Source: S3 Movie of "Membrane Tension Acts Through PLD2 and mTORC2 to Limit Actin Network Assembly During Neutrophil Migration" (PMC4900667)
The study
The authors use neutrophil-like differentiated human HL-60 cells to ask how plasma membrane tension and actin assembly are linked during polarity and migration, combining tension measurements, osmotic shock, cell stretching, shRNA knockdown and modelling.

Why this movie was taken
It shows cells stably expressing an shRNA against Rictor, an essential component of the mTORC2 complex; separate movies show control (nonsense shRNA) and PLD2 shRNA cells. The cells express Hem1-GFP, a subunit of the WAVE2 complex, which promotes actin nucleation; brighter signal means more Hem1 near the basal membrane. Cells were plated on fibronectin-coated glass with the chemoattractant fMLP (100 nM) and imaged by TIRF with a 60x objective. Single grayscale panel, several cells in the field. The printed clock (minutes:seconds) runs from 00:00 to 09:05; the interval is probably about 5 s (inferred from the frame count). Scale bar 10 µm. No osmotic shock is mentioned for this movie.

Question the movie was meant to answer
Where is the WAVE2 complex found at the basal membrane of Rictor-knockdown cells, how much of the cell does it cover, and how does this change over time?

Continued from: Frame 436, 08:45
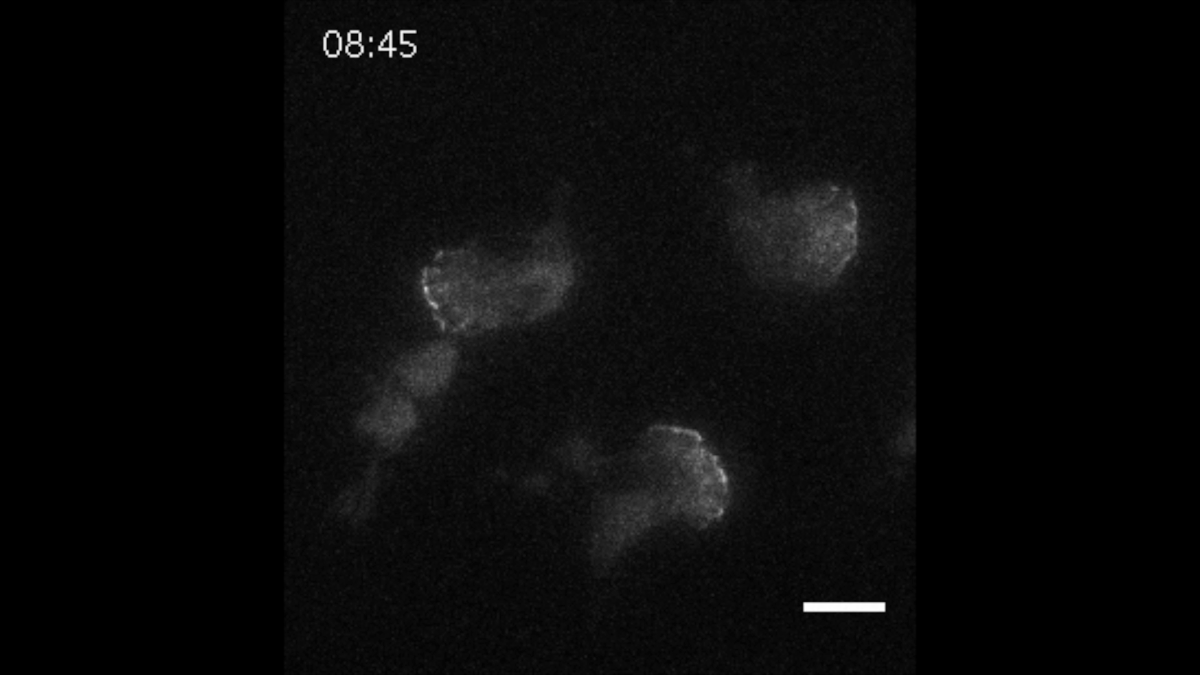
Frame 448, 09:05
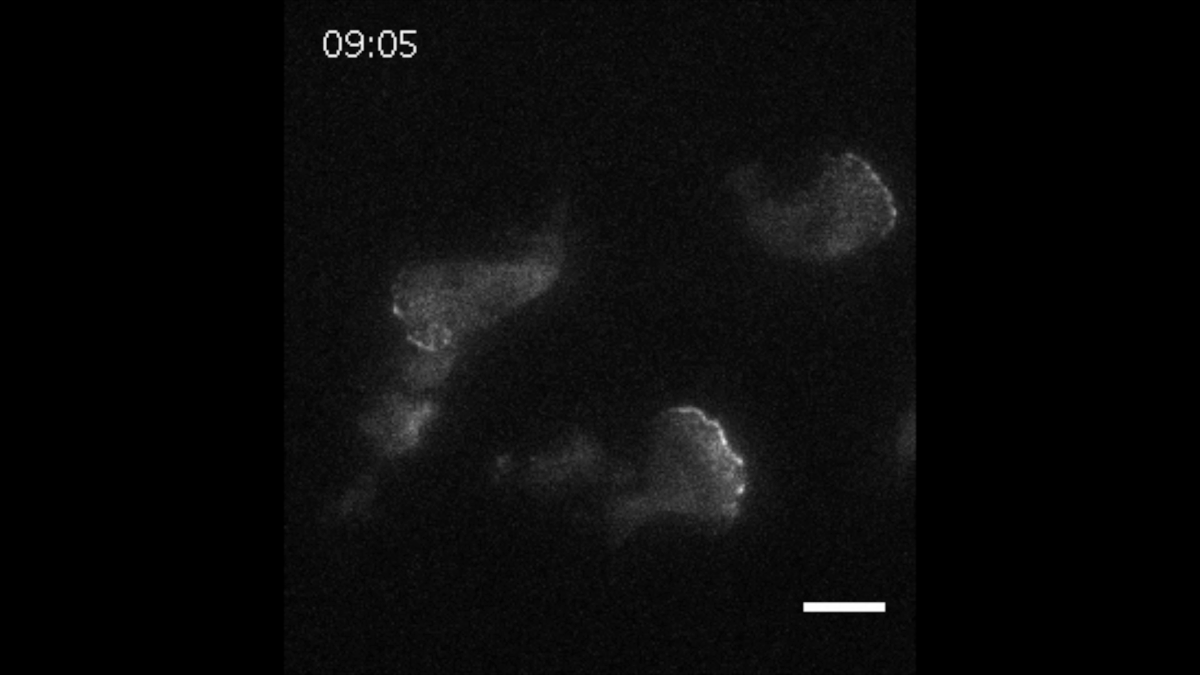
The upper cell reshapes its front again. Its scattered Hem1 puncta join by 08:55 into a rim about 12 µm long, which breaks at 09:00. By 09:05 WAVE2 remains mainly as a curled strip about 5 µm long at the corner touching its neighbour, plus a spot near the tip. The edge still advances about 3 µm. Losing WAVE2 from the free side here argues against contact consistently trimming it.

The lower cell's kinked rim deepens into a notch by 08:55, then smooths into an almost continuous arc of about 17 µm. It turns as it goes: one side of the front advances about 3 µm and the other less than 1 µm, while its rear draws in about 4 µm, so contraction is now catching up. The cell beyond advances nearly 5 µm and turns as Hem1 leaves one corner, its tail staying attached.

The third cell brightens diffusely along one side, without a clear rim. To the end, these Rictor-depleted cells remodel fronts often but confine Hem1 to part of the edge. Fronts in the companion control movie span a similar share of the edge, so no clear broadening shows here.

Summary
These neutrophil-like cells migrate by recruiting WAVE2 to one edge, where it presumably drives Arp2/3-dependent actin growth, while contraction probably draws in the rear. With Rictor depleted, they still polarise but replace their fronts often. The upper cell's first Hem1 arc drives protrusion from 00:00 and is gone by 01:20. It rebuilds a front by 03:25, which fails by 04:50, then reverses twice, forming new rims on former rear regions at 05:40–06:20 and 07:35–08:05. The third cell selects one of two lobes by 01:55, loses that rim by 02:30, and afterwards forms only weak, shifting sites. The lower cell goes minutes without a clear front, builds a broad one from 03:40 that lasts at least until it leaves the field near 05:30, withdraws it and forms another from 08:15. A cell beyond the upper one keeps a single front from 07:50. Protrusion generally accompanies Hem1 rims, though a 7 µm process grew without one (01:55–02:25), and fronts stall or reverse soon after their rims vanish.

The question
WAVE2 lies mainly at the basal membrane's leading edge, as puncta or a thin rim of about 5–20 µm, sometimes with speckles behind it. Brief streaks also appear beneath a rear or withdrawing end (00:30–00:40, 01:35). When a front is present, enriched membrane typically covers about a fifth of the footprint's edge, and at most between a third and two fifths. It never encircles a cell and often disappears for tens of seconds or longer. Over time rims form from puncta, shorten, break up and relocate (07:50–08:05 shows assembly).

The control movie gives nearly the same coverage by the same measure: again about a fifth of the edge, with a maximum just over two fifths. Control fronts also assemble from puncta, fail and reappear elsewhere. Edge enrichment is detected somewhat more often in the Rictor-depleted cells (roughly half against two fifths of outlines), but this is one movie of each with few cells, and the measure compares each cell with its own average, so it would miss a rise in WAVE2 over the whole basal membrane. The pair shows no clear broadening and cannot exclude a modest effect.

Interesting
First, the upper cell twice replaces a failed front with one on its old rear (05:10–06:20, 07:05–08:05). A control cell also gathers Hem1 near its former tail after losing its front, so reversal does not need Rictor loss. Losing a front may release inhibition through lower tension or free shared components, and optogenetic work in HL-60 cells found local negative feedback on Rac at the front itself (PMC10553818), which could end a front from within. The reversals are clear, their cause is not. Imaging a tension reporter, Hem1 and myosin together would test this.

Second, scattered Hem1 puncta often precede continuous rims (03:05–03:25, 07:50–08:05, 08:25–08:45), suggesting local nucleation, then positive feedback. Rims also break up, sometimes before failure but not always (08:25–08:45). I am fairly sure of the sequence, less of the mechanism. Faster imaging with Rac activity and actin reporters, plus acute Arp2/3 or Rac inhibition, would help.

Third, protrusion speed does not simply follow rim length. An arc shrinking from about 13 to 7 µm still advanced at about 13 µm/min (00:30–00:50), whereas a 17 µm arc advanced at 2–10 µm/min depending on the place along it (08:45–09:05). Local actin assembly or rear drag may set speed. Tails often lag, and in other HL-60 work cells lacking Rictor failed to activate Rho at the far side when Rac-driven protrusion began (PMC13279283), so weak rear contraction is a plausible contributor here, not shown. Edge tracking in many cells with a Rho or myosin reporter would test it.

